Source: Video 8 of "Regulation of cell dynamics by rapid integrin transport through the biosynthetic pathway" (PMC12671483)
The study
The authors follow newly made integrin α5, a subunit of the fibronectin receptor α5β1, in cultured human U2OS cells. They use the RUSH system: EGFP-tagged integrin α5 (RUSH-α5) is held in the endoplasmic reticulum by a streptavidin-KDEL hook until added biotin frees it all at once. They test how the underlying matrix affects where it goes.

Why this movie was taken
One U2OS cell expressing RUSH-α5 sits on a 9 µm-wide line coated with collagen plus anti-GFP, which traps the tagged integrin where it reaches the cell surface and limits its diffusion. Such lines support front-rear cell polarity. A companion movie uses fibronectin lines. Single panel, spinning-disk confocal, RUSH-α5 signal only, shown as an intensity colour code (dark blue/purple apparently low, yellow to white high). One frame per minute; the printed clock runs from 0 to 44 min, with biotin added just after the 0 min frame. No scale bar is visible; the line width is 9 µm.

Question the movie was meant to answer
On collagen, how does the distribution of RUSH-α5 along the cell change, if at all, after biotin is added?

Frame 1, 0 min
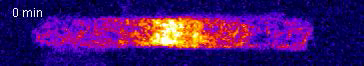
This U2OS cell is stretched along a collagen line 9 µm wide, and its newly made integrin α5 is still held in the endoplasmic reticulum (ER), where the RUSH-α5 tag binds the streptavidin-KDEL hook. RUSH-α5 is densest around mid-cell and thins toward both ends in a mottled pattern, as expected if ER sheets are stacked thickest around the nucleus and a sparser network runs outward. No nuclear shadow shows within the peak, so the optical plane probably lies beneath the nucleus. Neither tip is enriched, so there is no sign yet of a surface pool building at one end, although a little leaked integrin within the dim periphery cannot be excluded.

Biotin will outcompete the hook and free the integrin in one wave. α5 normally pairs with β1 in the ER, and the dimer usually matures in the Golgi before carriers take it to the plasma membrane. Here anti-GFP on the line should catch the tag where it surfaces, so signal accumulating there would report delivery sites rather than later diffusion. Collagen is not the ligand of α5β1, so the test is whether delivery is biased along the cell without fibronectin. One end is tapered and the other blunter, but a single frame cannot say which leads.

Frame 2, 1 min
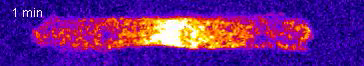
One minute after biotin, most of the integrin α5 is probably still in the ER: RUSH-α5 keeps its mid-cell peak and grades down toward both ends, with no compact Golgi-like cluster standing out. Biotin enters cells quickly, so many molecules may already be off the hook, but an unhooked integrin still has to be loaded at ER exit sites, and a cell cannot make this much new α5 in a minute.

The signal rises along the whole cell, but the cell-free background rises too, so a focus or exposure change around biotin addition probably explains much of it. The periphery now resolves into small patches and short strands, most likely ER network, though some could be early exit sites. The blunter end shows a patchy bright rim that was fainter before. ER reaching the edge or leaked surface integrin could produce it; Golgi-routed delivery this soon is unlikely, so it does not yet establish polarity.

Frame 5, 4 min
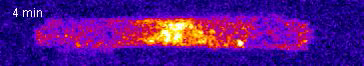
The integrin α5 is probably beginning to leave the ER, gathering from a diffuse network into discrete carriers. By 3 min, RUSH-α5 forms brighter puncta and short streaks between mid-cell and the blunter end. At 4 min one compact, very bright spot lies near the cell's side, at the outer limit of the dense ER on that side. It stands out while its surroundings dim, so it reflects local concentration rather than a general gain in signal. This timing suits cargo collecting at ER exit sites and in ER-to-Golgi intermediates, though without a marker an organelle drifting into the plane remains possible.

The mid-cell peak looks smaller and breaks into clumps, perhaps as cargo starts to collect near the Golgi. However, every region of the cell dims by about a third between 3 and 4 min, which ER emptying would not do, so this is a change in overall signal. The blunter-end rim dims in the same proportion, and both ends stay below the cell average, so there is still no secure evidence of polarised surface delivery.

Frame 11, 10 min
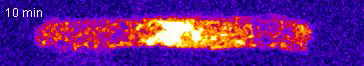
Integrin α5 is probably moving from the ER into the Golgi region. RUSH-α5 consolidates into a dense, irregular mid-cell mass, while round puncta sharpen around it by 8–9 min. Whole-cell brightness flickers from minute to minute, so the dim frames are the best test: at 9 min the periphery is as faint as at 4 or 6 min or fainter, yet the central mass and nearby puncta are brighter. That contrast favours real concentration of cargo. The puncta are plausibly ER exit sites or ER-to-Golgi carriers, and one on the tapered-end side of the mass holds its place from 8 to 9 min. Without a Golgi marker, the mass may still include perinuclear ER, and its saturated core hides further gain.

The bright spot seen at 4 min is gone by 5 min, so it was mobile or briefly in plane. Patches at both ends brighten and fade with the flicker, giving no secure sign of surface delivery or polarity. At 10 min, Golgi exit would only be beginning.

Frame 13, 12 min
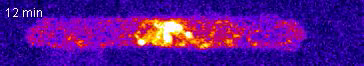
Integrin α5 is probably draining from the ER into the Golgi region. At 10 min RUSH-α5 fills a broad mottled zone between the central mass and the blunter end. By 12 min much of that zone has faded to sparse clumps, while an angular, still saturated core remains with separate bright bodies on either side. The 10 min frame was a bright one, so flicker explains most of that loss. The fairer comparison is with the dim 4 min frame: the whole cell is no brighter at 12 min, yet the saturated core is about one and a half times larger, which favours real transfer. Other RUSH cargo reaches the Golgi within about 10 min of biotin (PMC6605799).

The two flanking bodies keep roughly their places relative to the core over these minutes, which suits Golgi elements or clustered ER-to-Golgi intermediates better than fast carriers.

The patches at both ends fade by 11 min largely with the rest of the cell. Relative to the cell average, both ends stay low, at about 0.7, so no surface pool has visibly built up there. Both tips and the core shift together between 11 and 12 min, more likely stage drift than migration. Polarised delivery remains unseen.

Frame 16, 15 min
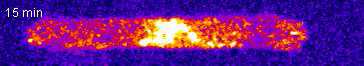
Integrin α5 is probably now in the Golgi region, and the first carriers may be leaving it. The saturated core and its two flanking bodies keep their arrangement from 12 to 15 min, supporting their reading as Golgi elements or stable clusters beside it.

At 13 min a row of small RUSH-α5 puncta trails from the flanking body on the blunter-end side. At 14 min that row is gone and a streak lies farther along the same cell side, and at 15 min a new set of bright puncta occupies that margin. Structures that rearrange within a minute suit mobile carriers, but one frame per minute cannot track them or separate post-Golgi carriers from late ER-to-Golgi ones.

At 15 min a short streak aligned with the cell axis appears near the blunter tip and a spot at the tapered tip. The streak could be an elongated carrier, but the whole cell brightens in that frame, so neither is secure evidence of surface delivery or polarity yet.

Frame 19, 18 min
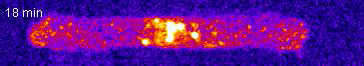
The Golgi region probably now holds much of the integrin α5 in this plane, while the first integrin reaches the cell's ends. From 16 to 18 min RUSH-α5 stays saturated in the angular core and both flanking bodies, as the mottled zone toward the blunter end breaks into sparse puncta. The 15 min frame was a bright one, so the abrupt drop to 16 min is mostly flicker. The persistence of core and flanking bodies further supports Golgi elements or stable clusters.

The marginal puncta seen at 15 min are gone by 16 min, and a spot near the blunter tip appears only at 17 min, as expected of mobile carriers or brief focus changes.

The main change comes at 17 min, when RUSH-α5 rises by roughly 40% in both ends within a minute while the shaft stays level. Both ends go from below the cell average to slightly above it, so general flicker cannot be the cause. At 18 min, among the dimmest frames so far, part of the rise is lost, but both ends still outshine the neighbouring shaft. Carriers arriving at the tips, with some integrin already trapped by anti-GFP, would fit. The tapered end is a little ahead, but both load together.

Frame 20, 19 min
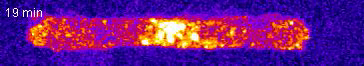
The integrin α5 that appeared at both ends is still there, although this frame adds little new. RUSH-α5 brightens by about 40% in every part of the cell at 19 min, from tips to core, while the cell-free background barely changes. Transport would not raise all regions alike in one minute, so this is a change in overall signal, and it also accounts for the broader saturated core.

The more informative feature is the profile. Both tips carry dense, fine-grained signal and outshine the stretches between them and mid-cell, whereas the original ER pattern was weakest toward the ends. A uniform gain in brightness would not reverse that gradient. Integrin trapped by anti-GFP could produce it, as could post-Golgi carriers crowding the tips, and the bright spots along the blunter end's margins fit either.

Relative to the whole cell, the tapered tip is unchanged since 18 min and the blunter one has gained slightly. The reversed profile has now lasted three frames, including the dim one at 18 min, which favours retained integrin over a passing cluster. With both ends enriched, no single front is evident.

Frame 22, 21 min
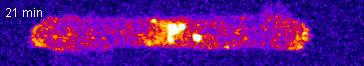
Some integrin α5 is now probably held at both ends of the cell. RUSH-α5 brightens almost everywhere at 20 min and drops by about a third at 21 min, too widespread and reversible to be transport. Yet at 21 min both tips stand about 20% above the cell average, more than in the equally dim 18 min frame. Trapping by anti-GFP at the surface would explain signal that persists and builds there, although carriers crowding the edge remain possible.

Several puncta inside the tapered tip and one at the blunter tip stand out at 20 min and are lost by 21 min, as expected of carriers or spots that pass out of the plane.

The core and the flanking body toward the blunter end remain saturated, so the Golgi region probably still holds abundant cargo. The other flanking body, still saturated at 18 min, has faded, and the core is somewhat smaller, although the cell as a whole is as bright as it was then. That suggests some cargo has left the Golgi region as the tips fill, though a body leaving the plane would look similar. Neither end clearly leads.

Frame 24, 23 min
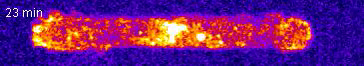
Some integrin α5 is probably accumulating at the surface of both ends as the Golgi region begins to give up cargo. In the dim 22 min frame, both tips again outshine most of the shaft between them and mid-cell. Enrichment that returns in every dim frame since 18 min favours retained integrin, as expected if anti-GFP traps it where it surfaces, over carriers passing through.

At 23 min nearly the whole cell brightens by about half while the background hardly changes. Delivery would not act everywhere in one minute, so the overall signal has changed. Within that frame the tapered tip carries several near-saturated patches along its edge. They could be clustered surface integrin or carriers waiting to fuse. The tapered end is now moderately ahead of the blunter one in both frames, but the blunter tip is also enriched, set off from a dimmer stretch behind it, so this is no single front.

The core and blunter-side flanking body stay saturated. However, at 22 min the saturated core covers about 30% less area than at 16 min, although the cell is equally bright. Partial Golgi export would fit, though a slow change of plane could add to it. Small puncta beyond the flanking body at 23 min may be carriers, though their direction is unknown.

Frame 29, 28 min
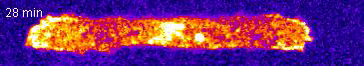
Integrin α5 is accumulating along the edges of both ends, probably at the surface, while the Golgi region still holds much of it. From 24 to 26 min the patchy edge signal becomes a thick, near-saturated RUSH-α5 rim at the tapered end and a nearly continuous crescent at the blunter one. At 27 min the whole cell dims, yet both rims survive and outshine most of the shaft, then stand out again at 28 min in the same places. Integrin trapped by anti-GFP would stay put like this, though carriers docked at the edge, or folded membrane there, could add signal.

Beyond the blunter rim, a faint projection appears at 25 min and is clearest at 26; by 27 min it has drawn back to a small point that remains at 28 min, probably a brief protrusion leaving an anchored tip. The tapered tip carries the broader rim and reaches slightly farther out at 28 min, but with both ends loaded this is at most a mild bias. The core's shrinkage at 27 min and recovery at 28 is mostly flicker. Still, at 27 min its saturated area is well below that at 22 min although the whole cell is brighter, so the Golgi region is probably losing cargo as the ends gain it.

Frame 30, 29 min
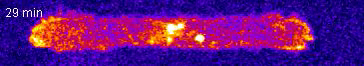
The integrin α5 is increasingly split between two pools, one in the Golgi region and one along both ends. The whole cell dims by about a third from 28 to 29 min, far too evenly for transport in one minute, so this is another dip in overall signal. RUSH-α5 nevertheless stays on both rims, which outshine nearly all of the shaft except the Golgi region. This dim frame with rims intact further supports integrin held at the surface by anti-GFP, though docked carriers could still contribute.

The tapered end keeps the broader, brighter rim and the blunter end a thinner crescent, so any bias remains mild and both ends are still loaded.

The saturated core shrinks to a small lobed cluster, as it did in the 27 min dip. The drop since 28 min is flicker, but the cluster is also much smaller than the core of the 21–22 min frames, in which the whole cell was dimmer, so some cargo has probably left the Golgi region. The blunter-side flanking body stays round, saturated and in place, suggesting a dense, stable store, probably a Golgi element. A few clumps persist along the cell margin beyond it, possibly carriers or small surface patches.

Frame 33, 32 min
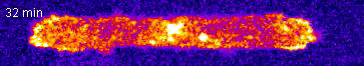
Integrin α5 remains enriched at both ends, and the surface reading gains some support. At 30 min the tapered end pushes a small flap off one side of the line, and at 31 min a fainter one off the opposite side; both are gone by 32 min. These are probably brief lamellipodia or ruffles that withdraw for lack of adhesion beyond the coating. Both flaps carry RUSH-α5, weaker than the rim, as expected if some integrin sits in plasma membrane not captured by anti-GFP, though carriers inside the flap could also contribute. The blunter end keeps its small point along the line, and at 32 min a faint veil spreads just ahead of it, so both ends are protrusive.

Both rims survive the dim 31 min frame. The whole cell brightens at 32 min, so that frame shows no delivery burst, but the ends now look nearly equal, weakening the mild tapered-end bias.

The core stays partly saturated, but at 31 min its saturated area is only about half that in the equally dim 27 min frame, so the Golgi region probably goes on losing cargo. The blunter-side flanking body elongates at 30–31 min and rounds up again without dimming, suggesting Golgi remodelling or a neighbouring carrier rather than its own export.

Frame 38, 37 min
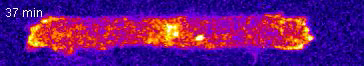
Integrin α5 is holding a near-steady distribution along both ends, while the Golgi region has become a smaller store. RUSH-α5 stays on both rims through the dim 33, 36 and 37 min frames, as expected of integrin trapped at the surface by anti-GFP, although fresh carriers replacing fused ones could look similar. The surge at 35 min brightens the whole cell by about half and is gone a minute later, so the thick saturated rim at the tapered end then is not a delivery burst. In the dim frames the two ends stay comparably loaded, without a clear single front.

The core falls mostly below saturation at 33 min and is only partly saturated at 36 and 37 min. In all three its saturated area is below that at 27–29 min, although the whole cell is at least as bright, so flicker alone cannot explain it and net export from the Golgi region is likely, unless the core has moved in depth. The blunter-side flanking body stays bright but is also smaller; at 34 min a strand seems to link it toward the core, favouring a Golgi element.

The blunter end's small RUSH-α5-rich point persists, probably anchored on collagen by other integrins, since collagen is not α5β1's ligand. At 37 min a thin, faint process sticks out sideways near this end, perhaps a filopodium or retraction fibre.

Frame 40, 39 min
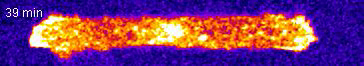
Integrin α5 keeps the same two-pool distribution, with one pool along both ends and the other in the Golgi region. In the dim 38 min frame, RUSH-α5 still marks both rims, though the tapered end's is patchier. At 39 min every part of the cell brightens by more than half over an almost unchanged background, too broadly for one minute of delivery. The thick saturated rim at the tapered end therefore cannot establish a front, especially as the two ends looked comparable a minute earlier.

The core re-saturates with this flicker. Compared like with like, it is about as large at 38 min as at 37 and at 39 nearly as large as in the equally bright 35 min frame, so the fast phase of loss from the Golgi region seems to be over and a residual store remains. The blunter-side flanking body stays bright beside it. Many small puncta dot the shaft at 39 min, perhaps carriers or surface clusters that the brighter frame reveals.

The cell's sides remain active: a RUSH-α5-containing bulge near the tapered end withdraws by 38 min and reappears at 39, while a weak flap near the blunter end comes and goes. These are probably ruffles finding little adhesion off the collagen. The blunter end's small point persists, consistent with stable anchorage.

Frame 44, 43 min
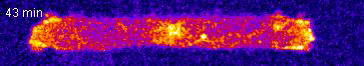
Integrin α5 keeps its pools at both ends and in the Golgi region, and the dim 43 min frame shows them clearly. RUSH-α5 is low along the shaft on either side of mid-cell, while both ends stand well above it, the reverse of the starting ER gradient. The general dimming is again flicker, so the low shaft does not by itself show ER emptying.

The tapered end's thick rim at 39 min reads as patches from 40 min, mostly because the whole cell dims, and forms a continuous rim again at 42 min. At 43 min the blunter end is at least as bright, so new α5 loads both ends without a persistent front. A bright streak along one side behind the blunter tip holds its place throughout, as expected of surface integrin trapped on the line, though a membrane fold could look similar.

The core loses most of its saturation at 43 min and the blunter-side flanking body looks smaller than in the equally dim 37–38 min frames. A little more export may contribute, but one dim frame cannot separate it from flicker. Side protrusions near the tapered end still come and go. The cell is only about 4% longer than at the start, so neither tip has advanced far.

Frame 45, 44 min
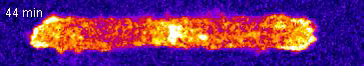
The integrin α5 ends the movie in the same two pools, one along both ends of the cell and one in the Golgi region. The whole cell brightens by about a third from 43 to 44 min over a nearly unchanged background, too evenly for a minute of delivery. RUSH-α5 again forms a nearly continuous saturated rim at the tapered end, while the blunter end carries a bright scalloped crescent, and averaged over each tip the two are equally bright. The rims probably mark a persistent surface pool rather than a late burst. The core re-saturates too, so its loss at 43 min was mostly flicker, and substantial cargo remains there. It is, however, about 40% smaller than at 24–28 min, when the cell as a whole was equally bright, so the Golgi region has probably exported part of its load.

Over 44 min, a mid-cell ER distribution gave way to enrichment at both ends. On collagen, new α5 in this cell therefore shows no lasting single front. Surface trapping by anti-GFP is the likeliest explanation, but without a surface marker, docked carriers or membrane folds may contribute. One cell cannot establish what fibronectin would change.

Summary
New integrin α5 travels from the ER, probably through the Golgi region, to the plasma membrane, where anti-GFP on the line should catch it. At 0 min RUSH-α5 is densest at mid-cell and fades toward both ends, as expected of ER-held cargo. From about 3 min it gathers into puncta, probably exit sites or ER-to-Golgi carriers. By 9–12 min it concentrates in a mid-cell core with flanking bodies, probably Golgi; other RUSH cargo gets there within about 10 min (PMC6605799). Short-lived puncta near the margins at 13–15 min could be carriers. At 17 min both ends rise together by about 40% while the shaft stays level. The enrichment survives the dim 18 and 21 min frames, forms thick edge rims by 24–28 min and then holds nearly steady to 44 min, which suits surface trapping.

The frame-to-frame flicker scales almost all regions alike, so it is a change in overall signal, not transport, and equally bright frames can be compared. Among them, the saturated core shrinks steadily from 16 to about 33 min, while the ends gain, and then changes little. That suggests partial Golgi export, though slow movement in depth could contribute, and a store remains at 44 min.

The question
On collagen, RUSH-α5 changes from a single mid-cell peak (0 min) to a compact central, probably Golgi, concentration (12 min), then to enrichment at both ends with a shrinking central pool (21, 32 and 44 min). Relative to the cell average, each end rises from about 0.6 at 0 min to about 1.2 at 21 min and 1.35 at 44 min. The tapered end leads mildly at 22–31 min, but the ends match at 32 and 44 min and the blunter end is slightly ahead at 43 min, so no lasting front emerges.

The companion movie of a cell on a fibronectin line differs sharply: one end loads from about 19–22 min and later outshines the other several-fold. The movie answers clearly for this cell, and the pair points to a matrix effect, but one cell of each cannot establish it. Saturation and the lack of a surface marker also limit the reading of delivery.

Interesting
First, the two ends load within the same minute although the Golgi region stays at mid-cell. Carriers may run to both ends, or fuse widely with retention favoured at the tips. I am fairly sure of the pattern, unsure of the cause. Faster ventral TIRF imaging of fusion, with and without nocodazole or anti-GFP, would separate these.

Second, the round body beside the core remains compact and bright for over 30 min, shrinking only late, after the core has lost much of its signal. It could be a slow-emptying Golgi element, an aggregate or a lysosome. In the companion movie of a cell spread on collagen, α5 likewise gathers beside the nucleus with the co-released cargo CD59 and persists there to about 40 min, which favours Golgi for the central pool as a whole. The body's persistence is clear, its identity is not; GM130, TGN46 and LAMP1 markers would test it.

Third, brief flaps extend beyond the line at 30–31 min and carry RUSH-α5. Some integrin may reach membrane that anti-GFP cannot hold, though carriers inside the flaps are possible. My confidence is low to moderate. A pH-sensitive extracellular tag, or anti-GFP staining of unpermeabilised cells, would show whether it is at the surface.

